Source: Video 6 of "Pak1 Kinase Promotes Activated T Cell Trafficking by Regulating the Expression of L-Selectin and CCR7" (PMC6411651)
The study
The authors delete Pak1 in mouse T cells and test whether this kinase influences how T cells travel to lymph nodes, using cell transfer, flow cytometry and imaging in living mice.

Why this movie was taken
It is one of three pairwise comparisons in an experiment with TMI-1, an inhibitor of ADAM17, the protease that cuts L-selectin from the cell surface. Untreated wild-type and TMI-1-treated Pak1-deficient CD4+ T cell blasts (activated in culture) were dye-labelled, mixed equally and injected into a vein of a normal C57BL/6 mouse. The exposed inguinal lymph node of the anaesthetised mouse was filmed by two-photon microscopy. High endothelial venules are labelled with anti-PNAd antibody (described as blue; cyan in the frames). T cells appear green or yellow-orange; the dyes were green CMFDA and red CMTPX, but which population carries which is not stated for this movie. Single panel; printed clock 0:00 to 17:21 (min:s); printed scale bar 40 µm (the caption says 50 µm). Time since injection is not stated.

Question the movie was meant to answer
How do the two transferred populations compare in number, position and movement in and around the venules and in the node tissue?

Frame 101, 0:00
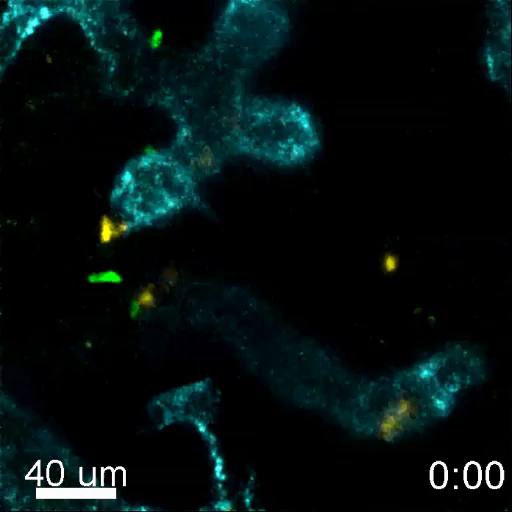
Lymph-node entry is under way: cells of both transferred populations are already at or beyond the high endothelial venules. PNAd marks these thick, branching vessels because their endothelium carries the sulfated sugars that L-selectin binds. In work on naive T cells, L-selectin tethers cells and lets them roll, CCR7 signalling activates LFA-1 for firm arrest, and the cells then cross the wall and crawl along stromal networks. ADAM17 clips L-selectin from activated T cells, so TMI-1 should preserve it. The comparison therefore asks whether Pak1-deficient blasts protected from shedding enter and move like untreated wild-type blasts.

The movie's opening title card identifies the populations: the CMFDA-like cells are untreated wild type (WT), and the other cells are TMI-1-treated and Pak1-deficient ("mutant" below, always treated here). About four WT and six mutant cells are visible, too few to rank entry. One mutant cell abuts the rounded venule end with a narrow extension toward its wall, which could mean exit or perivascular crawling. Another mutant signal overlaps the lower venule, either in the lumen, within the wall or just above or below it. A WT cell in the nearby tissue is stretched to roughly 17 µm, a polarised shape suggesting migration, whereas an isolated mutant cell farther out is compact. Movement itself cannot yet be judged.

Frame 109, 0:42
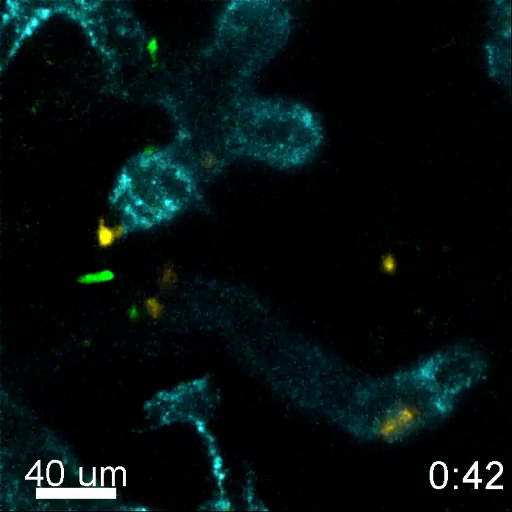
The blasts in the tissue are now visibly crawling, while those touching or overlapping venules mostly hold their places. The elongated WT cell advances about 4 µm along its long axis, roughly 6 µm/min, and stays stretched. This supports the earlier reading of a polarised migrating cell, probably driven by actin growth at the front and myosin contraction at the rear. A second WT cell, by the upper venules, shifts about 5 µm and forms a narrow process.

Migration is not confined to one population: a mutant cell moves about 6 µm toward the tip of the dim venule, away from its WT neighbour, which shrinks in view, perhaps by leaving the imaged depth. The isolated mutant cell barely moves.

The mutant cell at the rounded venule end gathers its body slightly away from the wall but keeps its extension there, so exit is not shown. The mutant signal over the lower venule shifts by no more than about 2–3 µm, which rules out free flow or rolling but not firm arrest or a position in or outside the wall.

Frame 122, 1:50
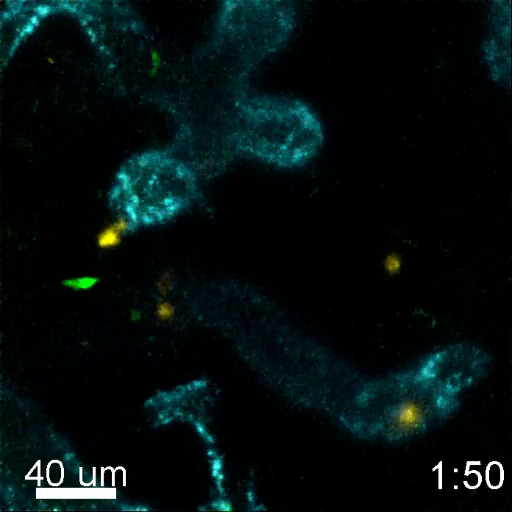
Blasts of both populations keep crawling in the tissue, while those at the venules mainly change shape. The stretched WT cell covers about 8 µm more in the same direction, near 7 µm/min, and tapers at both ends, as expected of persistent amoeboid migration. The WT cell by the upper venules also continues, by about 6 µm, and the mutant cell near the dim venule tip advances about 6 µm. Both populations are therefore motile, but these few tracks cannot rank them.

Over the lower venule, the elongated, two-part mutant signal condenses into one rounded body and its centre shifts about 6 µm. A single cell probably contracted or turned end-on to the imaging plane, though a second cell leaving that plane would look similar. It stays within the PNAd outline, so exit is not shown.

The mutant cell at the rounded venule end loses its side projection but keeps the wall-directed one, its body nearly stationary, consistent with adhesion or slow crossing. The WT cell on that venule's opposite side fades, probably out of depth, so its loss is not evidence of entry.

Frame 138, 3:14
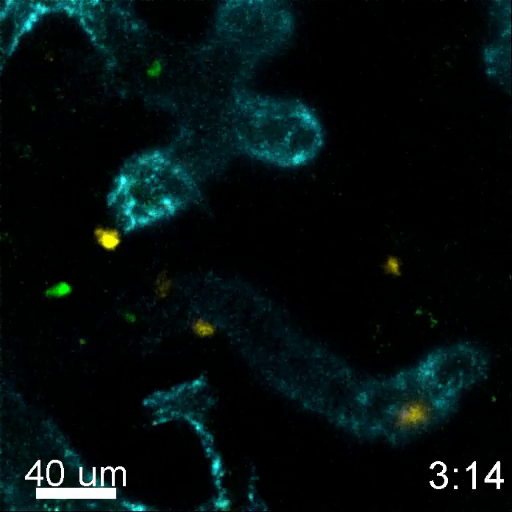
Both populations keep crawling in the tissue, and the fastest migrant is now a mutant cell. It travels steadily about 20 µm from the dim venule tip to that vessel's lower margin, about 15 µm/min, while its faint mutant neighbour stays put. The path follows the PNAd edge, so it may be crawling on perivascular stroma, though overlap at a different depth is possible. The WT migrant covers about 12 µm, near 8 µm/min, alternately shortening and stretching, as expected of amoeboid cycles of protrusion and rear contraction. One fast cell does not rank the populations.

The mutant cell at the rounded venule end withdraws its wall-directed extension by about 2:30, then extends a new process to the side facing away from the vessel, its body almost stationary. That weakens the slow-crossing reading; a rear process released after an unseen exit, or perivascular probing, fits better.

The mutant cell over the lower venule and the isolated mutant cell barely move, so the mutant population includes slow as well as fast cells.

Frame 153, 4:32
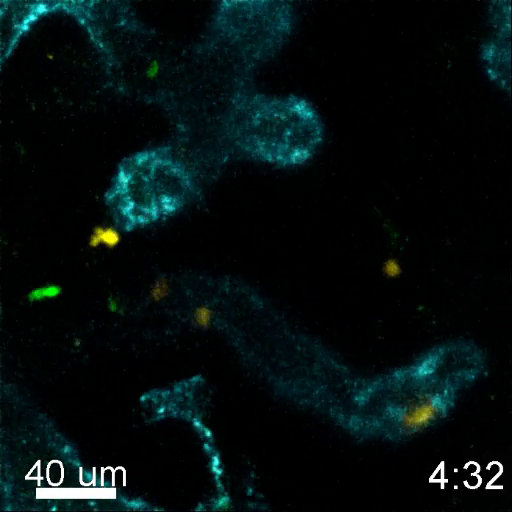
Migration is now intermittent, and each population includes both moving and nearly stationary cells. The WT migrant shows its stepping cycle: its front advances while its rear holds until about 3:40, then the rear catches up. It covers roughly 7 µm at about 6 µm/min. This order fits actin-driven protrusion followed by myosin-driven rear retraction, though neither is imaged. A faint WT cell near the dim venule's tip dims and is next clear about 11 µm away, so it has probably crawled too.

The fast mutant cell continues briefly, turns back after about 3:40, then rounds and dims as it overlaps the dim venule's margin. It is probably reorienting and perhaps moving deeper; the overlap does not show re-entry into the vessel.

At the rounded venule end, the mutant cell's outward process lengthens and becomes lobed while its body stays anchored. Active growth fits perivascular probing better than a released rear process.

The upper WT cell now holds its place, so slow behaviour is not confined to mutant cells. The mutant cell over the lower venule holds until about 4:16, then elongates and slides about 4 µm along the vessel by 4:32, still inside the PNAd outline.

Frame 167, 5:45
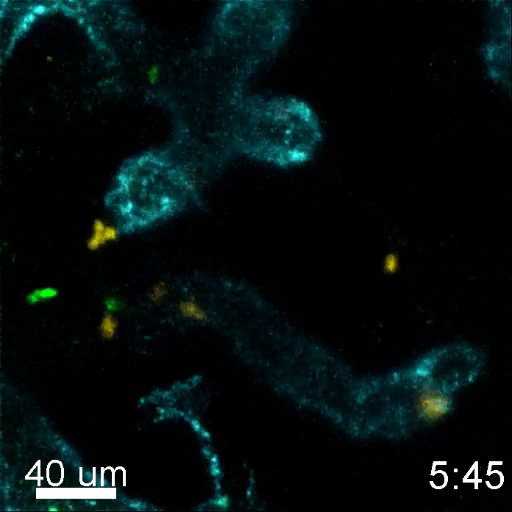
The most active cells are now those at or near venules, while the WT migrant pauses: it moves under 2 µm yet stays stretched, so it has stalled without losing its polarised shape. The mutant cell over the lower venule rounds up and continues along the vessel, by about 8 µm. Roughly 7 µm/min is crawling speed, far too slow for blood-borne rolling. It stays within the PNAd outline, so luminal, intramural and overlying perivascular crawling all remain possible.

At the rounded venule end, the anchored mutant cell spreads into three lobes, including a new one beside the wall. Competing protrusions without net travel strengthen the probing interpretation.

The formerly fast mutant cell rests until about 5:20, then stretches roughly 6 µm back toward the dim venule's tip, consistent with repolarisation. Another mutant cell appears beside the faint WT cell within about 10 s, after 5:35. It probably entered the imaged depth; no exit from a venule is seen. From about 5:35 a WT cell also comes into view over the wide venule at the edge of the field.

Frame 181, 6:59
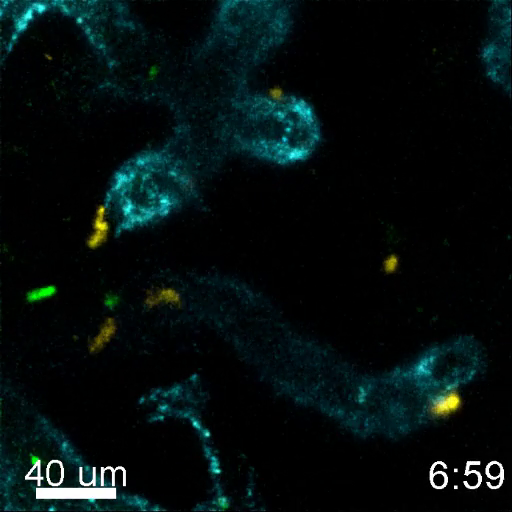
Blasts of both populations are now changing position at venules, and the mutants give the movie's first plausible exit candidates. Over the lower venule, the mutant cell brightens from about 5:56 and shifts roughly 7 µm to the PNAd margin, partly clearing it. At the other upper venule end, a faint mutant signal inside the outline moves about 10 µm outward and strengthens as it reaches the outer edge after 6:22. Both fit late crossing, but cells rising into focus along the outer wall would look similar.

The WT cell over the wide edge venule crawls about 25 µm within its PNAd outline, near 20 µm/min, the fastest movement so far. It may be crawling inside the lumen or over the wall.

The lobed mutant cell at the rounded end resolves its competing protrusions: it withdraws the lobe touching the wall and extends about 7 µm along the vessel's outer contour while its rear holds. This favours perivascular crawling.

The formerly fast mutant travels about 10 µm back and merges optically with a dim mutant neighbour, so contact is possible but unproven. The recent mutant arrival elongates to about 20 µm away from the faint WT cell, as if polarising to migrate. The WT migrant stays stalled yet stretched.

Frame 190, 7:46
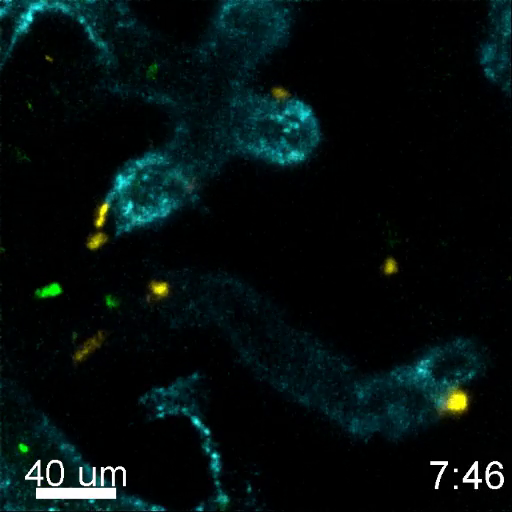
The lower-venule mutant blast now strengthens its case for exit: it shifts about 4 µm farther outward and rounds into a bright body at the PNAd margin, with a dim part trailing into the vessel outline. A front that has emerged and is pulling out its rear would look like this, but so would a cell on the outer wall rising into focus. The mutant candidate at the upper venule end barely moves, so its exit remains unsettled.

At the rounded end, the mutant crawling cell separates by 7:20 into a thin rod hugging the wall and a rounder body behind. It may be constricted at a waist in a narrow perivascular gap, though two closely apposed cells, until now seen as one, are possible.

The merged mutant pair at the dim venule's tip condenses into one compact body by 7:30; one cell probably rounded while the other left focus or became hidden, so contact remains unproven. The recent mutant arrival migrates about 9 µm. The WT migrant ends its stall by reversing: it advances about 4 µm back the way it came, with its former rear now leading. The WT cell over the wide edge venule slows, covering about 8 µm.

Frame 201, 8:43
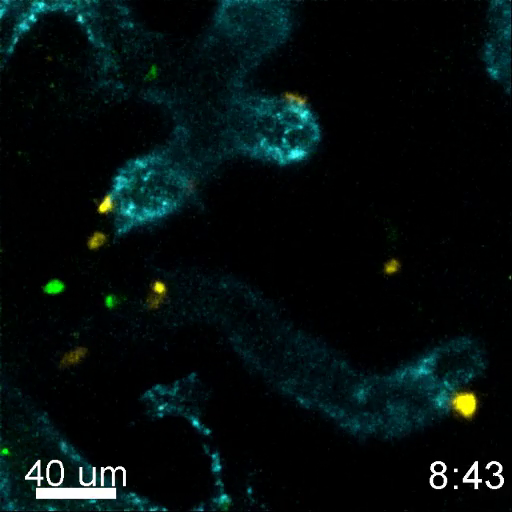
The lower-venule mutant blast shifts another 5 µm outward into a compact body that still abuts the PNAd margin, and its dim trailing part is gone by 8:22. A rear drawn out of the vessel wall fits this sequence, strengthening the case for exit, although an outer-wall cell moving laterally remains possible. The other mutant candidate, at the upper venule end, flattens and slides about 8 µm along the outer contour. In other work T cells that have crossed the endothelium crawl in a perivascular channel before leaving [PMC9715433], so this fits a cell held there, its origin unproven.

At the rounded end, the mutant rod shortens against the wall and its gap from the stationary rounder body widens without a visible bridge. The lobed body was therefore probably two apposed cells.

The compact mutant body at the dim venule's tip again resolves into bright and dim parts, consistent with two overlapping cells. The recent mutant arrival crawls about 7 µm, while the WT migrant continues its return by only about 2 µm and rounds up. The WT cell over the wide edge venule covers about 8 µm toward the field edge. A WT signal inside the upper venule end at 8:22 lasts a single acquisition, too brief to show arrest or entry.

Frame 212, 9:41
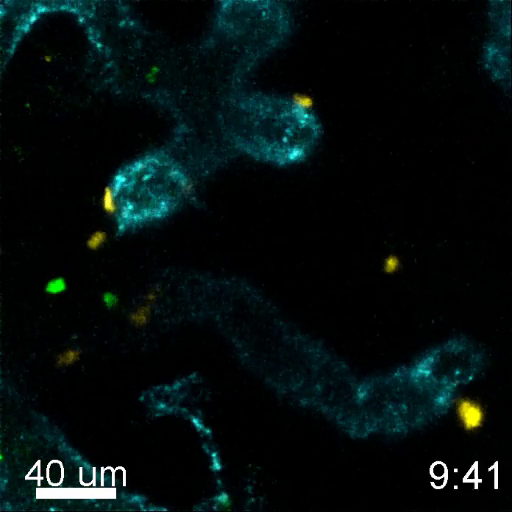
The lower-venule mutant blast now leaves the vessel wall for the surrounding tissue. From about 9:15 it stretches obliquely with its narrower end toward the wall, then pulls that end in by 9:41, leaving a narrow gap after about 5 µm of travel. Front advance followed by myosin-driven rear retraction would produce this order. It fits a cell finishing exit, but also a perivascular cell letting go.

Near the dim venule tip, the bright mutant cell disappears by 8:54, probably out of depth. The dimmer mutant cell elongates and moves about 10 µm away from the tip, so it has polarised and begun migrating. A faint signal stays behind it, either a thin rear or a separate cell.

Two other mutant cells remain on venule walls: the rod re-elongates flat against the rounded end, and the upper cell slides about 4 µm along its contour. Both suggest adhesive perivascular crawling. The WT migrant has stalled again, now compact. The WT cell over the wide edge venule crawls out of the field.

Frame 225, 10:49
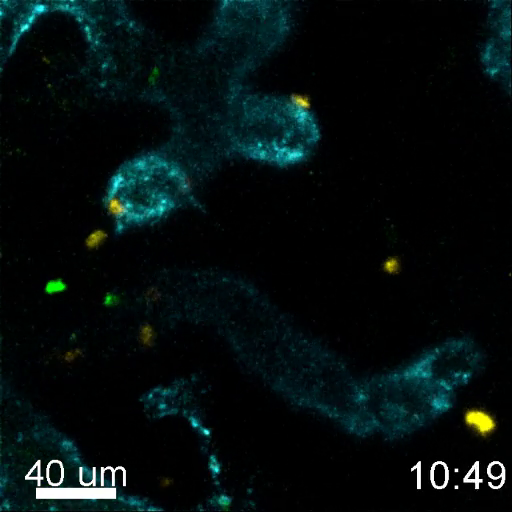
The lower-venule mutant blast is now migrating through the surrounding tissue. It covers about 6 µm, near 6 µm/min, widening its gap from the wall. It elongates along its path from about 10:17, then curves, so it has repolarised without turning back. This shows detachment but adds nothing on whether it came from the lumen.

At the rounded end, the mutant rod shortens between 10:02 and 10:17 and shifts about 5 µm to overlap the PNAd wall. It may be crawling over the vessel or entering its wall from outside. The PNAd outline also shifts outward slightly, so a change in optical depth may exaggerate this. The mutant cell on the upper venule end holds its place.

The dim mutant cell near the dim venule's tip travels about 10 µm away, leaving the faint signal behind. That signal is therefore probably a separate cell or a shed fragment, not its rear. The recent mutant arrival fades, probably out of depth, while the WT migrant remains stalled.

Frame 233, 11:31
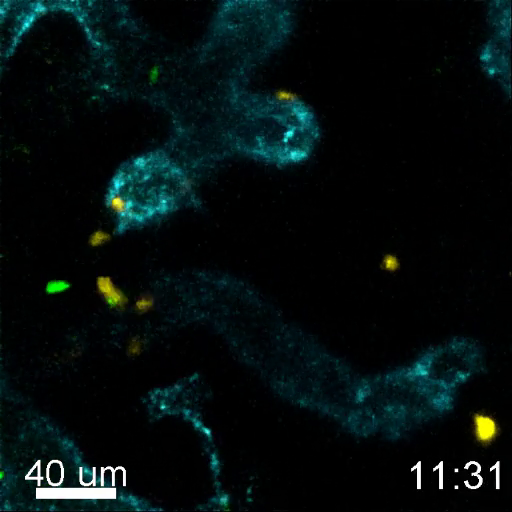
The mutant cell on the upper venule end reverses along the wall. It stretches into a thin band by 11:10, then draws in its rear, travelling about 8 µm back along the contour it had followed earlier. A turn without leaving the wall fits adhesive perivascular crawling. At the rounded end, the mutant rod elongates and then rounds up within the PNAd band without crossing it, so re-entry remains unproven.

Near the dim venule's tip, the faint mutant signal left behind strengthens from about 11:15 into a cell-sized body, so it is a cell rather than a fragment, and it shifts roughly 4 µm. Its former neighbour crawls about 9 µm farther away. Between 11:25 and 11:31 an elongated mutant blast, roughly 20 µm long, appears whole over the faint WT cell. Crawling cannot produce this in one 5 s step, and nearby cells do not change, so it was carried in, entered from another depth or is an imaging artefact. The overlap does not prove contact.

The lower-venule mutant blast advances about 4 µm farther from the wall and becomes more compact. The WT migrant stays stalled but elongates slightly, perhaps repolarising.

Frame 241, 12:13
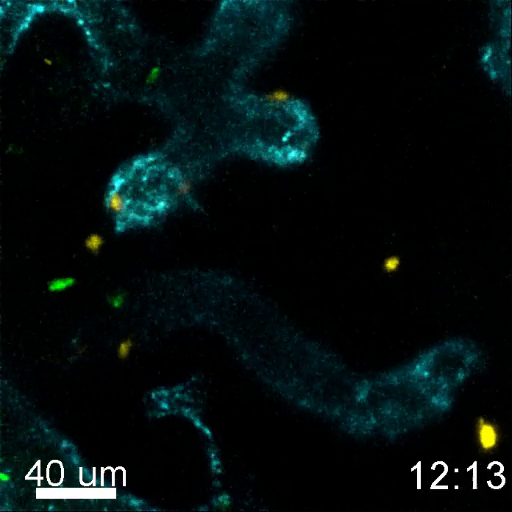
The elongated mutant blast and the mutant cell beside it vanish together between 11:31 and 11:36, while the faint WT cell beneath stays put. The blast was therefore present for a single acquisition. The other cells and the PNAd signal keep their brightness, which argues against a depth shift of the whole field. Flow through an unlabelled vessel or an acquisition fault could explain it; crawling, at 1–2 µm per step, could not.

Steady migration continues elsewhere. The lower-venule mutant blast advances about 4 µm farther into the tissue, ending with a narrow vessel-facing tail, consistent with a rear not yet retracted. The dim mutant migrant gains about 5 µm. The WT migrant lengthens and shifts 2–3 µm, so it may be repolarising after its stall. A WT cell is back over the wide edge venule, moving little.

At the rounded end, the previously stationary mutant body moves about 3 µm away from the wall, while the rod stays within the PNAd band. Their divergence supports two separate cells. The mutant cell on the upper venule end slides about 3 µm farther in its new direction, suggesting local patrolling of the wall rather than directed departure.

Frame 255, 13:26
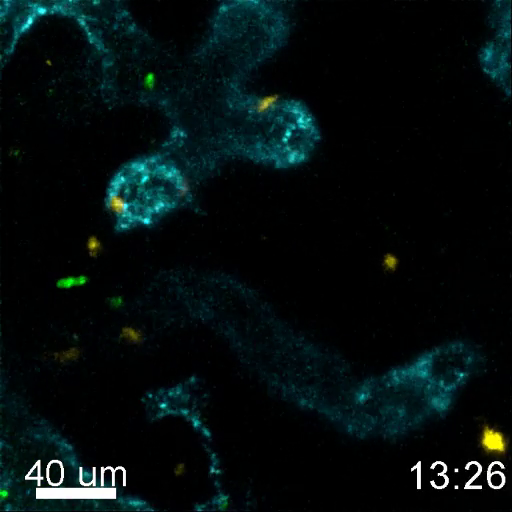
The stalled WT migrant is moving again: it lengthens from about 13 to 16 µm and advances steadily by roughly 5 µm, near 4 µm/min, continuing its return. Its pause was therefore reversible, and the slight elongation noted earlier probably was repolarisation. The lower-venule mutant blast slows to about 3 µm/min. Its tail toward the vessel sharpens around 12:49–13:00 and is largely drawn in by 13:26, fitting partial myosin-driven rear retraction.

The dim mutant migrant reverses after about 12:23 and crawls roughly 8 µm back toward the dim venule, suggesting local searching. At the upper venule end, the wall-hugging mutant slides about 7 µm farther and now overlaps the PNAd margin; re-entry is not shown. The WT cell over the wide edge venule also crawls, by about 8 µm, so both populations have cells moving in contact with, or over, venules.

The mutant rod, its neighbouring body and the isolated mutant barely move. Neither cell that vanished near the dim venule's tip is back in place. Other faint cells strengthen elsewhere without visible tracks from vessels.

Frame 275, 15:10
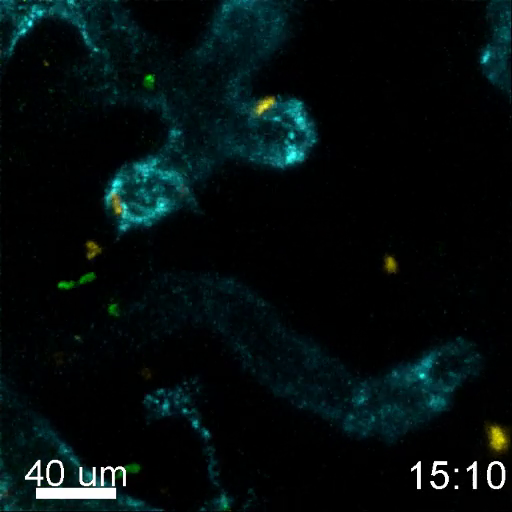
A WT blast now gives the movie's clearest exit-like sequence, at the wall of the wide edge venule. Its signal appears within the PNAd band from about 13:40. By 14:50 it pushes a narrow front past the margin, at 14:54–15:04 it is two-lobed with a waist near the margin, and by 15:10 most of it lies outside. In other work crossing lymphocytes take such an hour-glass shape [PMC6581778], and T cells need about 1.5 min for each wall layer [PMC9715433]. Depth is not resolved and the scale label hides part of the cell, so the lumen is not proven as its origin.

In the tissue, the WT migrant holds one end almost fixed while the end nearer the venules extends about 4 µm, and from about 14:55 it becomes a 20 µm dumbbell, probably squeezing through a gap or dragging an anchored rear. A dim mutant cell near the dim venule's tip crawls steadily away, about 20 µm at 12 µm/min, fading as it goes.

The lower-venule mutant blast gains only about 3 µm, still showing a vessel-facing tail until about 14:55. The mutant rod and upper wall cell stay on the PNAd band, consistent with adhesion. The other WT cell over the wide edge venule leaves the field.

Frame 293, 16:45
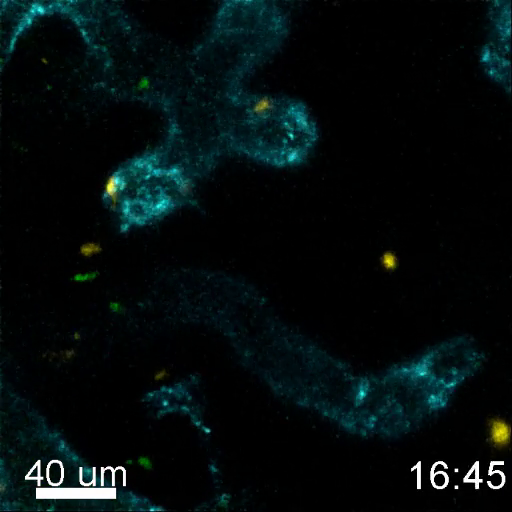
The WT blast at the wide edge venule completes its separation. It clears the PNAd margin with a tapered rear still pointing to the vessel until about 15:50, then draws most of it in and lies free, about 7 µm farther into the tissue. Front first and rear last is the order expected of a cell leaving the wall, though one detaching from the outer surface would look similar.

The mutant rod at the rounded venule end crawls along the wall. It lengthens along the PNAd band by 15:42, its bulk gathers at the leading end by about 16:13, and a thin rear remains behind. Its bright body ends about 9 µm from where it started, at the outer PNAd margin. Travel along the contour fits adhesive crawling in or on the wall.

The dumbbell-shaped WT migrant withdraws its trailing end by about 7 µm, mostly before 15:42, while its front advances under 2 µm. It remains one cell, which supports a delayed rear release and argues against division.

Elsewhere, a faint mutant cell shifts about 7 µm. The lower-venule mutant blast rounds up as it reaches the field edge, so further travel there cannot be measured, and the upper mutant wall cell dims in place.

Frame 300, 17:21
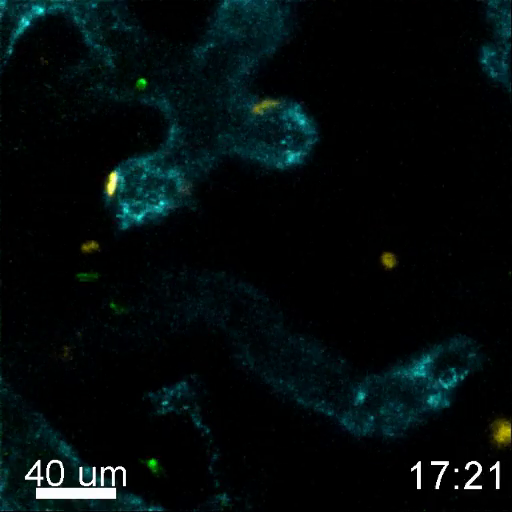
The wall-crawling mutant rod at the rounded venule end completes a crawling step by drawing in its rear. Its thin trailing part is gone by about 17:11, and it becomes a bright rod roughly 12 µm long at the outer PNAd margin. Its centre gains under 2 µm, which fits rear retraction while adhering to the wall, not exit. The upper mutant wall cell lengthens from about 8 to 14 µm along its contour only at 17:21, perhaps repolarising.

Among WT cells, the one that left the wide edge venule trails a thin process toward it at about 17:00–17:11, then compacts after about 4 µm of travel. The upper one rounds up in place, and the former dumbbell thins and dims with little travel, probably sinking out of depth. The isolated mutant stays put; the lower-venule mutant is cut by the field edge, so its movement can no longer be read. A faint mutant cell fades, probably out of depth.

The movie ends with mobile and slow cells, and one strong exit candidate, in each population. With few cells and no depth information, it cannot by itself rank their entry or motility.

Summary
Lymph-node entry depends on blasts using L-selectin to engage PNAd on high endothelial venules; in work on naive cells, tethering is followed by CCR7- and LFA-1-dependent arrest, crossing and crawling on stroma. TMI-1 should keep L-selectin on the Pak1-deficient blasts ("mutants" here). The movie begins after some cells appear to have entered and shows mainly the later steps.

Tissue blasts crawl intermittently, at about 4–15 µm/min when moving, with fronts advancing before rears retract. The stretched WT migrant moves away until about 4:30, stalls, then reverses from about 7:00. Each population supplies one strong exit candidate. A mutant overlaps the lower venule from 0:00, slides along it from about 4:16, reaches the margin by 6:59 and leaves a gap by 9:41. A WT cell appears in the wall of the wide edge venule from about 13:40, constricts at the margin by 14:54 and is free of it after about 15:50. Either may instead have started outside the wall. Another WT cell crawls over the wide venule at about 20 µm/min from 5:45 to 6:59. Two mutants crawl along venule contours from about 7:00 to 17:21.

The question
The title card identifies the populations, so the movie allows a direct but small comparison. In ten sampled frames, 2–5 WT and 4–7 treated mutant cells exceed one size and brightness threshold. The mutants are thus at least as numerous, and cells of both lie over venules, at their walls and in tissue. Long wall association is commoner in mutants, but WT cells also crawl over a venule and leave one. Speeds overlap: mean track speeds are about 2–4 µm/min for two WT cells and 1–6 µm/min for four mutants, with faster bursts in both. By the same count, the companion movie labelled WT with untreated mutants shows 8–15 WT against 1–4 mutants, which would fit a rescue by TMI-1. The movie labelled treated with untreated mutants, however, shows nearly equal numbers (6–7 and 5–8). One field each, few cells, no depth and no L-selectin signal mean these frames cannot establish that TMI-1 restores entry.

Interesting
1. The WT migrant travels about 30 µm, then retraces over 20 µm by 17:21. It may be following a stromal fibre as a two-way track. I am confident of the reversal, not of the fibre. Imaging a fibroblastic reticular cell reporter in three dimensions would test it.

2. Two mutant blasts slide along venule contours for minutes without clearly leaving, and one reverses. In other work T cells crawl at about 5 µm/min in a perivascular channel between endothelium and reticular cells before leaving at few sites [PMC9715433]; that would fit here. Wall association is fairly secure, but which side of the wall they occupy is not. Labelling the lumen and reticular sheath, then blocking LFA-1 or CCR7 after entry, would separate the possibilities.

3. The isolated mutant blast stays compact and within about 4 µm of its starting place throughout, while neighbours crawl. It could be held by an antigen-presenting cell, poorly polarised or dying. The arrest is clear; its cause is unknown. A dendritic-cell reporter, a calcium sensor and a viability dye would distinguish these.

